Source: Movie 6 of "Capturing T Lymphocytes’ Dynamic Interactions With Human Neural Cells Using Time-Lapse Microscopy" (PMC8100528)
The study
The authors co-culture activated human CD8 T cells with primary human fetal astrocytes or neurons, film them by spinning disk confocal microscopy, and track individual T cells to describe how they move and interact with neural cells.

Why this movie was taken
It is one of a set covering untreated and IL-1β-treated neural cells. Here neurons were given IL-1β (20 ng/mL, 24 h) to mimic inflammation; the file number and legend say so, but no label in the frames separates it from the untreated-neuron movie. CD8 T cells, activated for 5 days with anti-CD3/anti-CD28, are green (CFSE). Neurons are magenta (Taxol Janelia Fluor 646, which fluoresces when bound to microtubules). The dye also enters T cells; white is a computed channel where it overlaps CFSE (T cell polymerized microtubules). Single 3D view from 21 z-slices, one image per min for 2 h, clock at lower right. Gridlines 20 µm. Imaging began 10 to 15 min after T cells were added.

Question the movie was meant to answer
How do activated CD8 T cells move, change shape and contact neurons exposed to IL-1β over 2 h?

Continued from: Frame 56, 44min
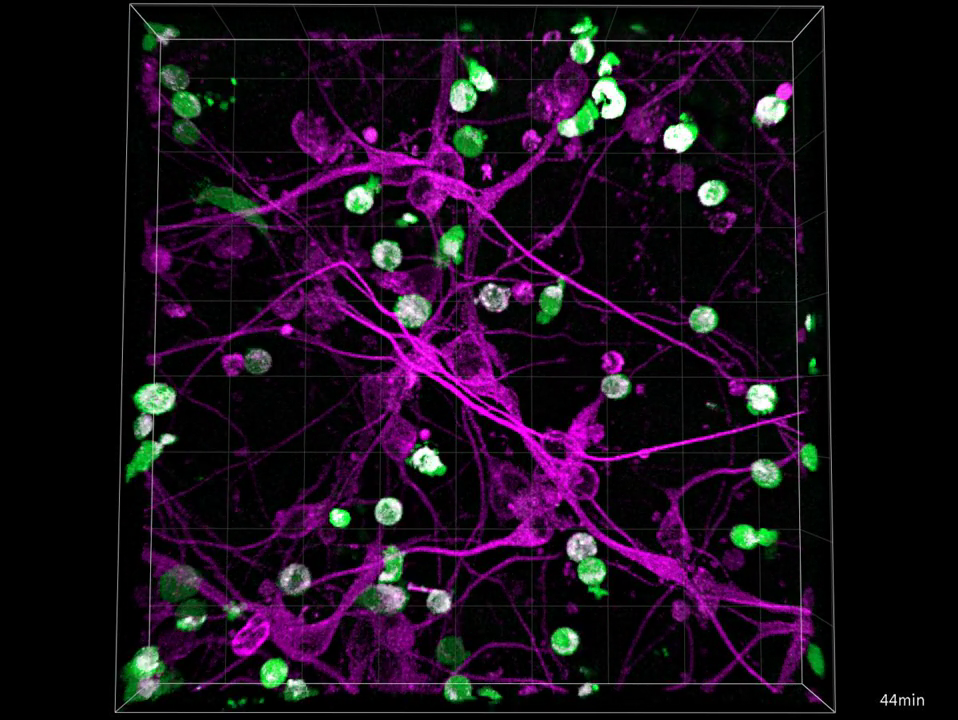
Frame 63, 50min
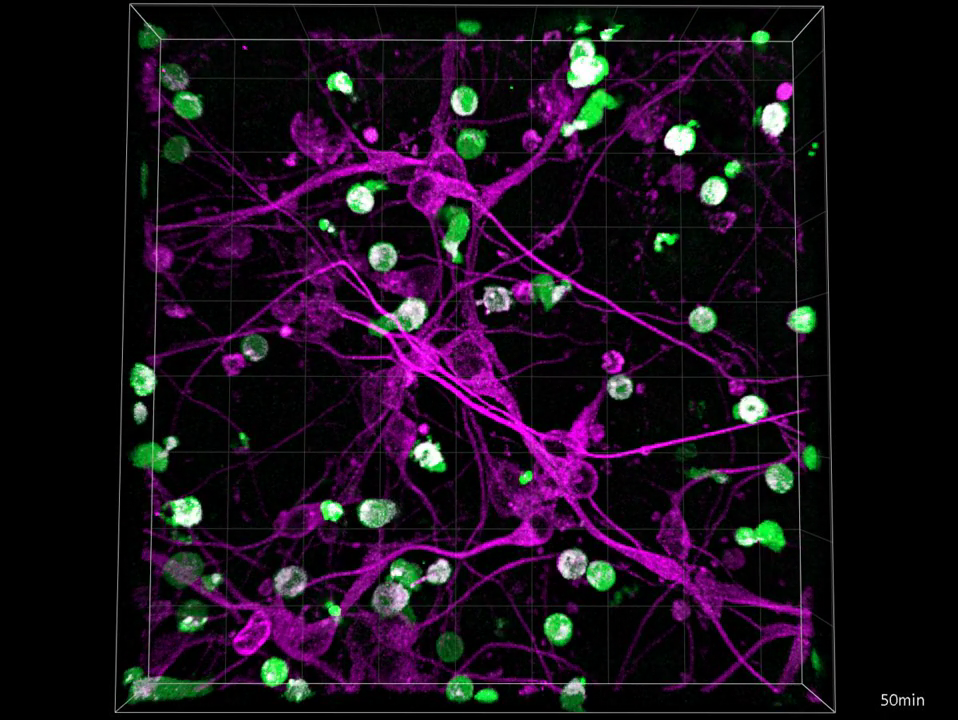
The CD8 T cells keep switching between crawling, scanning and resting. Where neurites converge, a round T cell sends a lobe onto the bundle by 46 min and stretches to about 20 µm by 48 min, its microtubule-rich body drawn out behind a microtubule-poor front. By 50 min it is round in its original place with only a small lobe left, so polarization need not lead to migration, probably because the rear stays adherent or the front collapses.

The T cell that polarized near another fascicle at 41 to 44 min instead covers about 17 µm in two minutes and leaves the field.

Beside the neuronal soma, the C-shaped T cell separates from its partner, rounds and meets another T cell. The partner stretches from its microtubule-rich tail, so their contact was brief. The central T cell is back on the small Taxol-positive body from 47 min and still touches it at 50 min, again probably scanning.

The beaded extension's tip stays beside a round T cell while its own body shifts about 8 µm, possibly showing tip adhesion. The neurons remain stable.

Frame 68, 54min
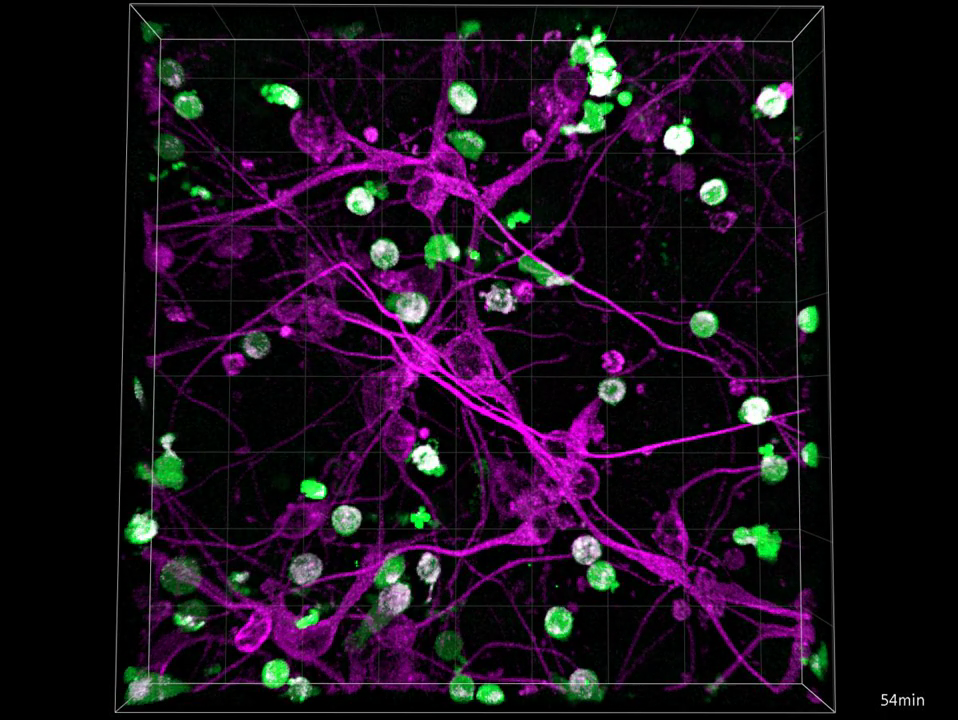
Anchored scanning remains the main behaviour of the polarized CD8 T cells. The T cell on the neurite bundle swings its front roughly 90° while its microtubule-rich tail stays almost exactly in place. A T cell near the edge of the field does the same, stretching its front, drawing it in and spreading it again around a fixed tail. The central T cell still touches the small Taxol-positive body at 52 min, then slides off by 53 min and lies stretched, about 15 µm long, along a neurite. This contact lasted about six minutes, its longest so far, yet it too ends in release, probably because an adherent uropod leaves the actin front free to turn.

Another T cell travels instead, elongating by 52 min, compacting, then elongating again over about 16 µm. Its microtubules end up toward the rear, which favours crawling over drift.

The round cell where neurites converge loses its lobe by 52 min and shows a small one again by 54 min. The beaded extension swings off its round neighbour, weakening the tip-adhesion idea. The neurons remain stable.

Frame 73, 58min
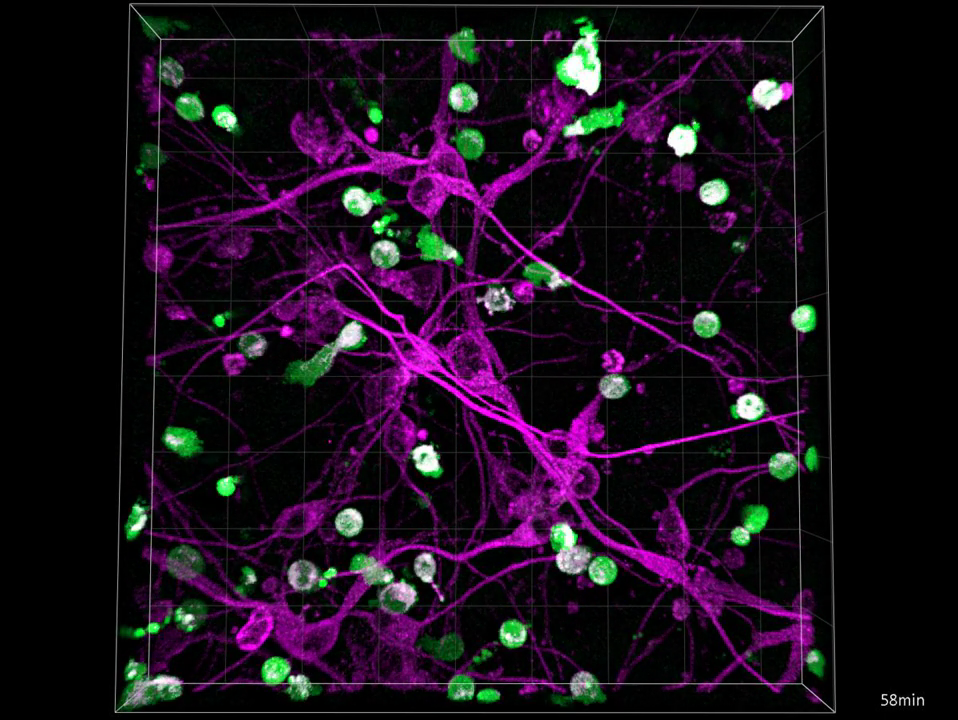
The round CD8 T cell where neurites converge now turns its stop-start probing into travel. It pushes a lobe out by 55 min, is stretched by 56 min, then pulls its rear free and carries it about 18 µm by 58 min, reaching some 24 µm in length. Its broad front contains few microtubules, while the rounded rear is full of them and sends thin strands into the neck. This fits actin driving the front and a uropod trailing. Its earlier failed attempt suggests that rear release, probably by myosin contraction and loss of adhesion, was the missing step.

Beside the neuronal soma, another T cell stretches at 55 min but is round again by 56 min, its body barely displaced. The central T cell also compacts by 56 to 57 min, then re-extends from the same tail position, so its anchor again outlasts its front. The T cell on the neurite bundle likewise swings its front around a nearly fixed tail. The neurons remain stable.

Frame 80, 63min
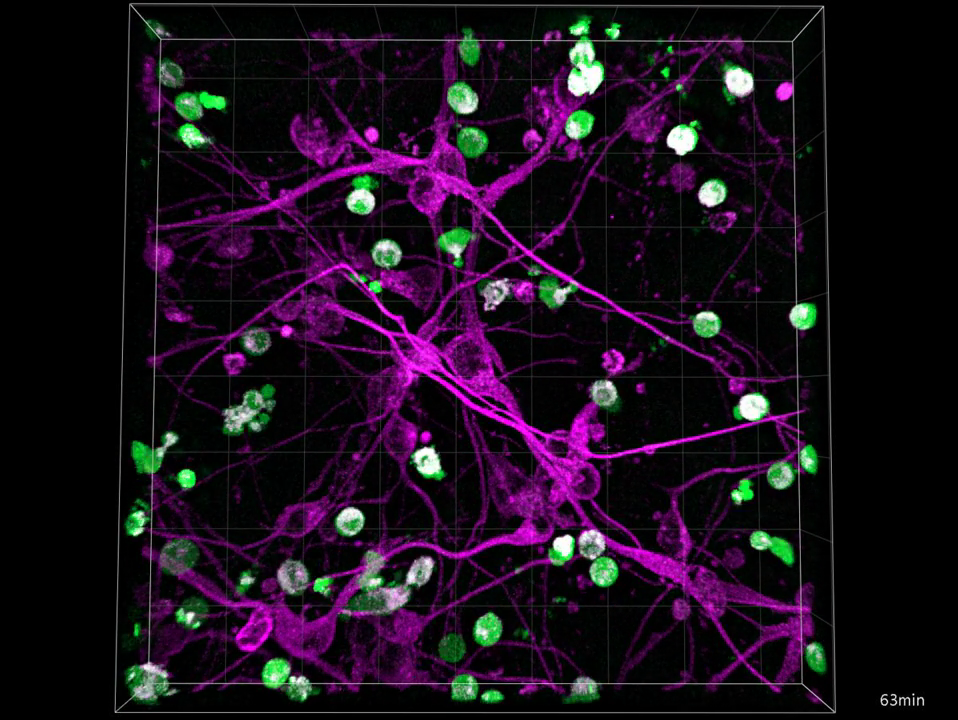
The CD8 T cell that had just turned probing into travel keeps advancing but loses its clean front-rear shape. It is still stretched at 59 min, but by 61 min its microtubule-rich rear has caught up with its front and the cell is a lobed mass. By 63 min it is a cluster of rounded, CFSE-positive blebs of a few micrometres, with microtubule signal spread among them, yet its middle has moved about 19 µm since 59 min in the same direction. Rear contraction without a stable front could produce this, since T cells with disrupted microtubules can advance by blebbing (PMC2808253). Apoptotic blebbing is also possible, and no death marker is present to separate the two.

Beside the neuronal soma, a round T cell stretches to about 20 µm by 62 min, then its microtubule-rich end meets or overlaps the beaded-extension cell. That cell's extension, present at 62 min, is gone at 63 min, either retracted or hidden.

Near the field edge, another T cell swings its front around a fixed microtubule-rich tail. The central T cell and the one on the neurite bundle do much the same. The neurons remain stable.

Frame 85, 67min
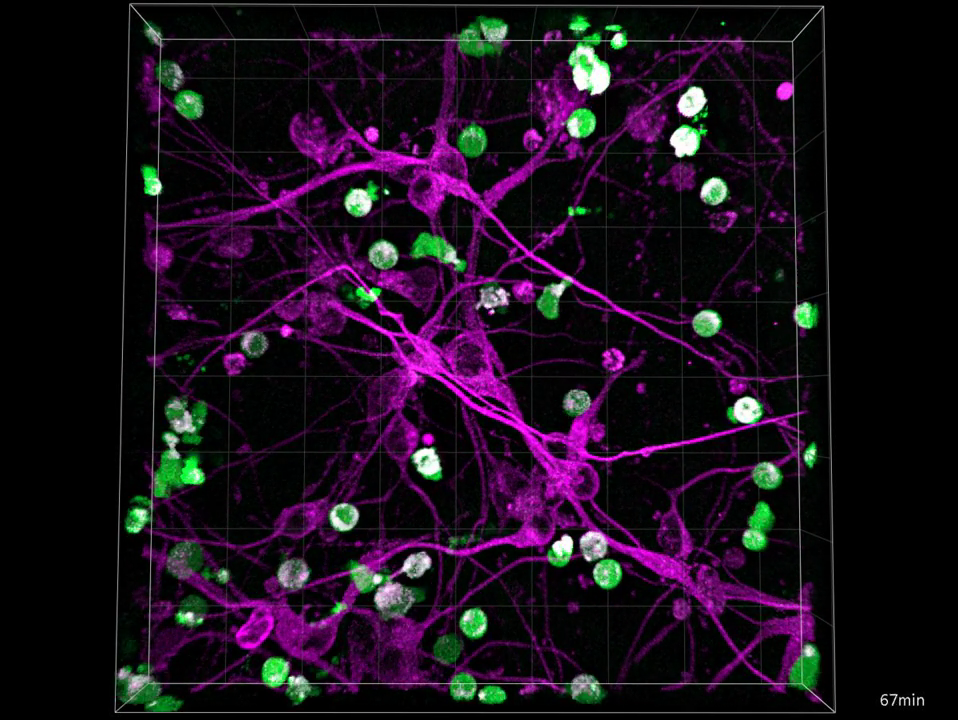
The blebbing CD8 T cell is alive enough to build a new front, so its lobes were more likely reversible blebs or ruffles than apoptotic breakup. By 64 min it throws a broad, microtubule-poor front toward the field edge and stretches to about 20 µm, with microtubules concentrated behind. By 65 min the whole cell has moved about 17 µm and its lobes meet or overlap the microtubule-rich tail of the edge T cell. It then stays there, still lobed, through 67 min. The directed extension favours crawling over drift, and the stop probably reflects contact with that cell.

Near the upper somata, a round T cell leaves its place by 65 min and appears beside another about 16 µm away, a further T cell encounter.

The central T cell and the one on the neurite bundle again swing their fronts around nearly fixed tails. The beaded extension is visible again from 64 min, so it was hidden or briefly retracted rather than lost. The neurons remain stable.

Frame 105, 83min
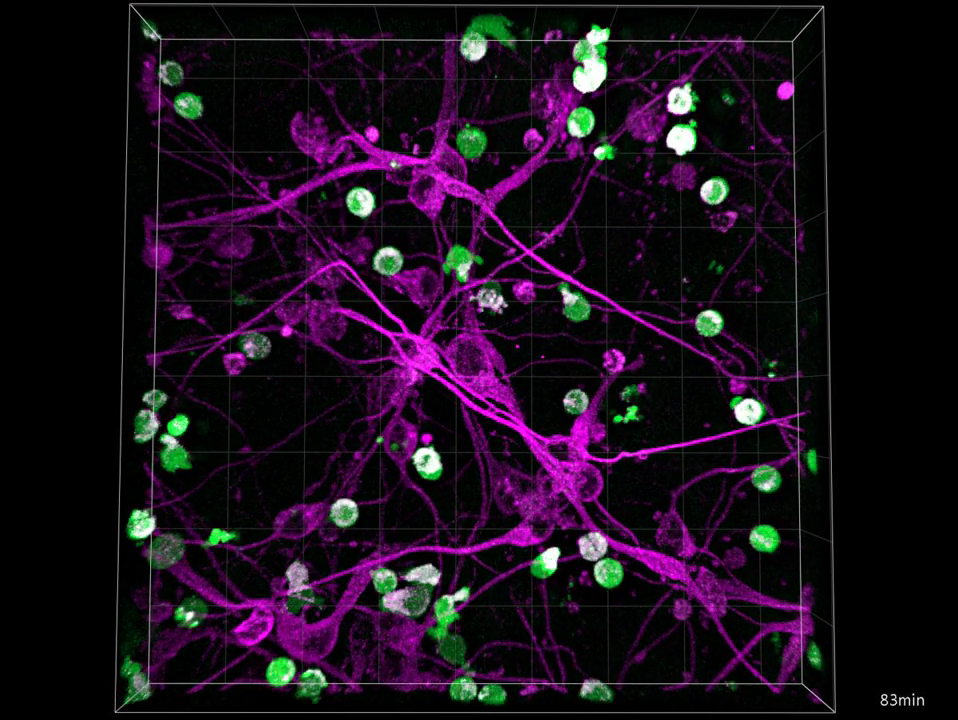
CD8 T cells that had rested as spheres are still becoming polarized more than 80 min into the film. Near the lower neuronal somata, a round T cell shifts about 15 µm without polarizing, which could be drift, then by 81 min stretches into a branched crawler that overlaps a dimmer T cell. A small, compact, microtubule-rich T cell beside the thick fascicle holds its place through 82 min, then by 83 min has moved about 5 µm behind an enlarged microtubule-poor lobe, again as expected of an actin-driven front. The beaded-extension cell becomes wedge-shaped over the same two minutes and its extension disappears, possibly resorbed or hidden as the cortex reorganizes.

A small, microtubule-poor CFSE-positive body stretches at 81 min and covers about 30 µm between 78 and 83 min. It may be a small crawling T cell, though a drifting fragment is possible.

The lobed T cell stays close to the edge T cell, about 18 min after they met. That cell and the central T cell keep their tails nearly fixed while their fronts rebuild. The T cell on the neurite bundle does so until about 80 min, then draws in its front. The neurons remain stable.

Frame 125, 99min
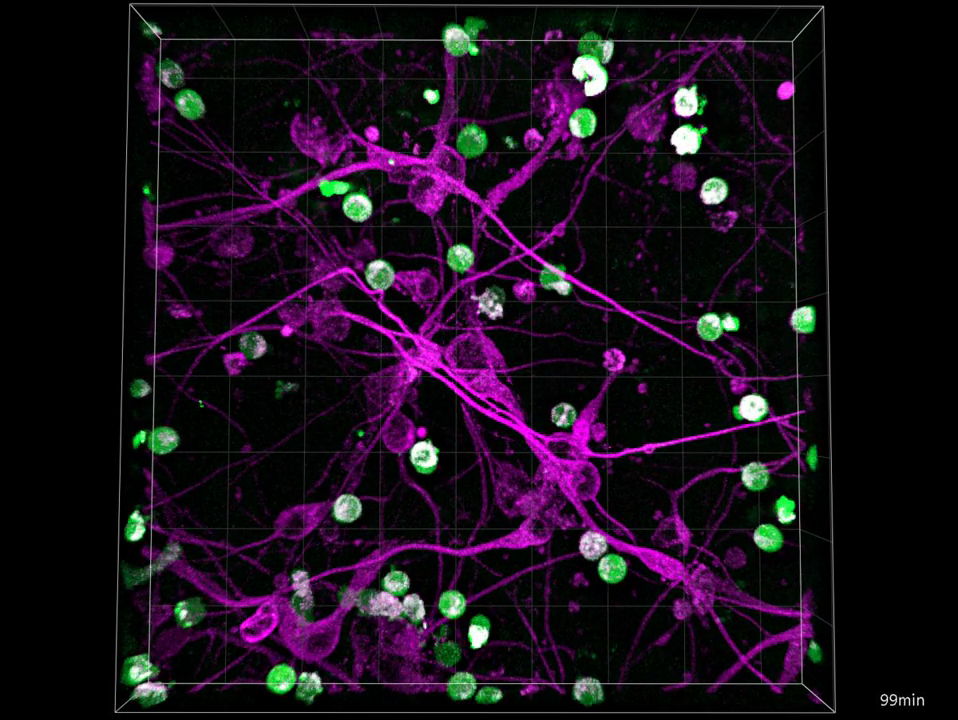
Several polarized CD8 T cells return to spheres, a further sign that motility here comes in bouts. The T cell on the neurite bundle, a scanner for some 75 min, is nearly round by 86 min beside its former tail position and settles as a sphere by about 91 min; its microtubule signal spreads from about a fifth to nearly half of the cell. The branched crawler near the lower somata is also round by about 88 min. Probably their actin fronts collapse and cortical tension rounds them up.

The small microtubule-rich T cell crawls instead. It covers about 15 µm from 83 to 86 min, microtubule-poor front leading, pauses, then adds about 9 µm and compacts by 94 min. Another small T cell near the field edge travels about 13 µm between 94 and 97 min and stops beside a round T cell.

The central T cell's front swings to the opposite side while its tail barely shifts. A beaded strand reappears at 90 to 92 min beside the former wedge-shaped cell.

One thin neurite, straight at 95 min, is sharply kinked by 96 min, just after a round T cell shifted about 3 µm toward it. A push or local pull is possible, but force is not reported. The other neurons remain stable.

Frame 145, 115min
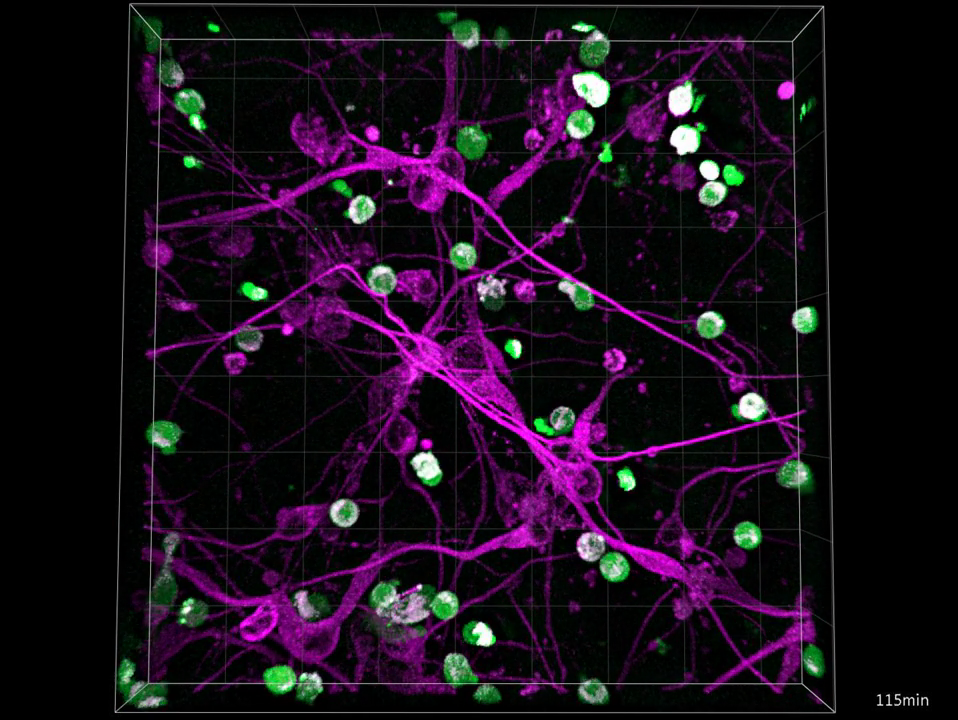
Small CFSE-bright bodies about 5 µm across, probably small T cells, supply most of the travel while the large round CD8 T cells mostly stay put. The one resting beside a round T cell leaves by 102 min, ending a short T cell contact, and seems to cover nearly 60 µm by 115 min, about half of it between 107 and 110 min. A second covers about 45 µm, with a turn and a stall. A third, microtubule-rich, enters near 107 min and stops against a round T cell. Uneven pace and changing shape favour crawling over the same neurites, but all three head broadly the same way, and loose CFSE-positive fragments pass through, so flow may contribute.

The central T cell's front is back on the opposite side by 105 min, while its microtubule-rich tail still holds the same neurite, an adhesion more than 100 minutes old. The T cell near the field edge likewise pivots its front, trailing a narrow tail. The neurons remain stable.

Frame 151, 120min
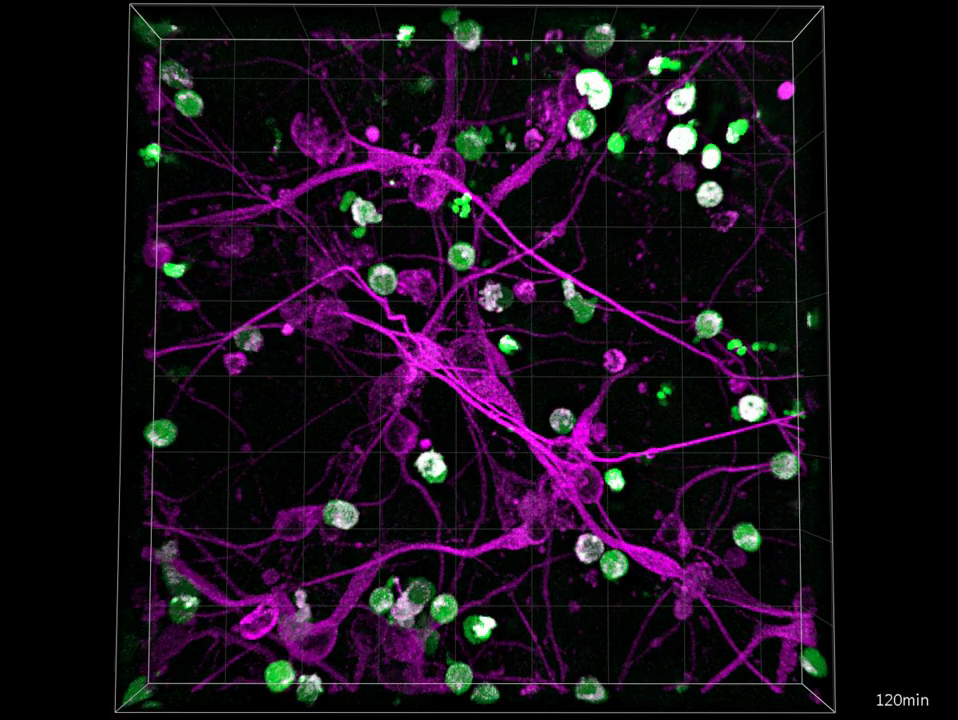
At two hours, the large polarized CD8 T cells are still scanning from fixed rears. The central T cell keeps its microtubule-rich tail on the same neurite while its front broadens by 117 min, narrows, stretches sideways at 119 min and compacts again. Over a lower neuronal soma, another T cell stretches by 117 min, shortens, then stretches again, probably as its actin front is rebuilt.

Small CFSE-bright bodies still do most of the travelling. One passes the cluster of microtubule-rich round T cells and covers about 30 µm; another enters from the edge and slows beside them. A third goes roughly 40 µm and looks fragmented by 120 min, though fast motion between z-slices could split its image. Their shared direction strengthens the case for flow, while similar bodies that barely move are probably adherent.

The neurite that kinked at 96 min has partly straightened there, but by 117 to 118 min it bends sharply again about 6 µm farther along, where no T cell lies. The neurite may have slack, from lost tension or local detachment, so the earlier bend need not have been caused by the round T cell beside it. The rest of the neuronal network is intact.

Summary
Activated CD8 T cells settled onto a living neuronal network and alternated between round resting, crawling and scanning. At 0 min most were spheres; a few were elongated, and by 3 to 6 min the central ones were crawling up to about 23 µm in 3 min. From 9 min, several kept a microtubule-rich tail nearly fixed while a microtubule-poor front extended, swung and collapsed, probably actin pushing ahead of an adherent uropod. The central cell's tail held one neurite to 120 min, while its front touched a small Taxol-positive body repeatedly, for one to about six minutes. Spheres polarized at 11 to 16, 41 to 44, 55 to 58 and 78 to 83 min. Polarity was reversible: the cell that polarized at 13 min was round by 20 min, the fascicle T cell by 29 min, and the T cell on the neurite bundle scanned until about 80 min, then rounded; all three were spheres at 120 min. Late on, small CFSE-bright bodies supplied most travel, perhaps with flow. The neuronal network persisted.

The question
The movie answers this partly. It clearly shows how T cells move and change shape: crawling (3 to 6 min), polarization (11 to 16 and 41 to 44 min), anchored scanning (9 to 120 min, clearest at 18, 63 and 120 min) and rounding (20, 29 and 86 to 99 min). Front contacts were usually brief, whereas rear attachments could last over 100 minutes. Many T cells hardly polarized, and some apparent travel could be drift. The movie alone cannot show whether IL-1β caused any of this. In the companion untreated-neuron movie, the elongated share of T cell-sized objects fell from about 18% to 1% over two hours, against a steady 12 to 14% here, but that is one film of each, and T cell dye signal also rose further there. No molecular synapse, killing or clear neuronal injury is shown; one neurite kinked at 96 min beside a round T cell and again by 118 min away from any T cell.

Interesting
1. The central T cell's tail outlasted dozens of minutes of front turnover. The uropod may carry a durable adhesion that allows scanning without travel. I am confident of the behaviour, not the mechanism. Blocking LFA-1 or VLA-4, or imaging integrins and actin, with and without IL-1β, would test it.

2. Polymerized-microtubule signal rises from about 29% to 48% of T cell area by 24 min, then levels off near 50%. Single resident cells gain it while neuronal signal stays constant, so they probably take up Taxol dye; slight CFSE dimming may add a little. Micromolar taxol kept T cells spherical and stationary on ICAM-1 (PMC2808253), so the dye could favour rounding. The untreated film shows the same rise (38% to 67%). I am sure of the rise, unsure of its effect at this dose. Dose series, dye-free controls and fixed tubulin staining would help.

3. One T cell broke into blebs at 61 to 63 min while still advancing, then extended and moved about 17 µm by 65 min. Blebbing may be reversible, not death. I am moderately sure it is one cell. Annexin V, a caspase reporter and faster imaging would test this.

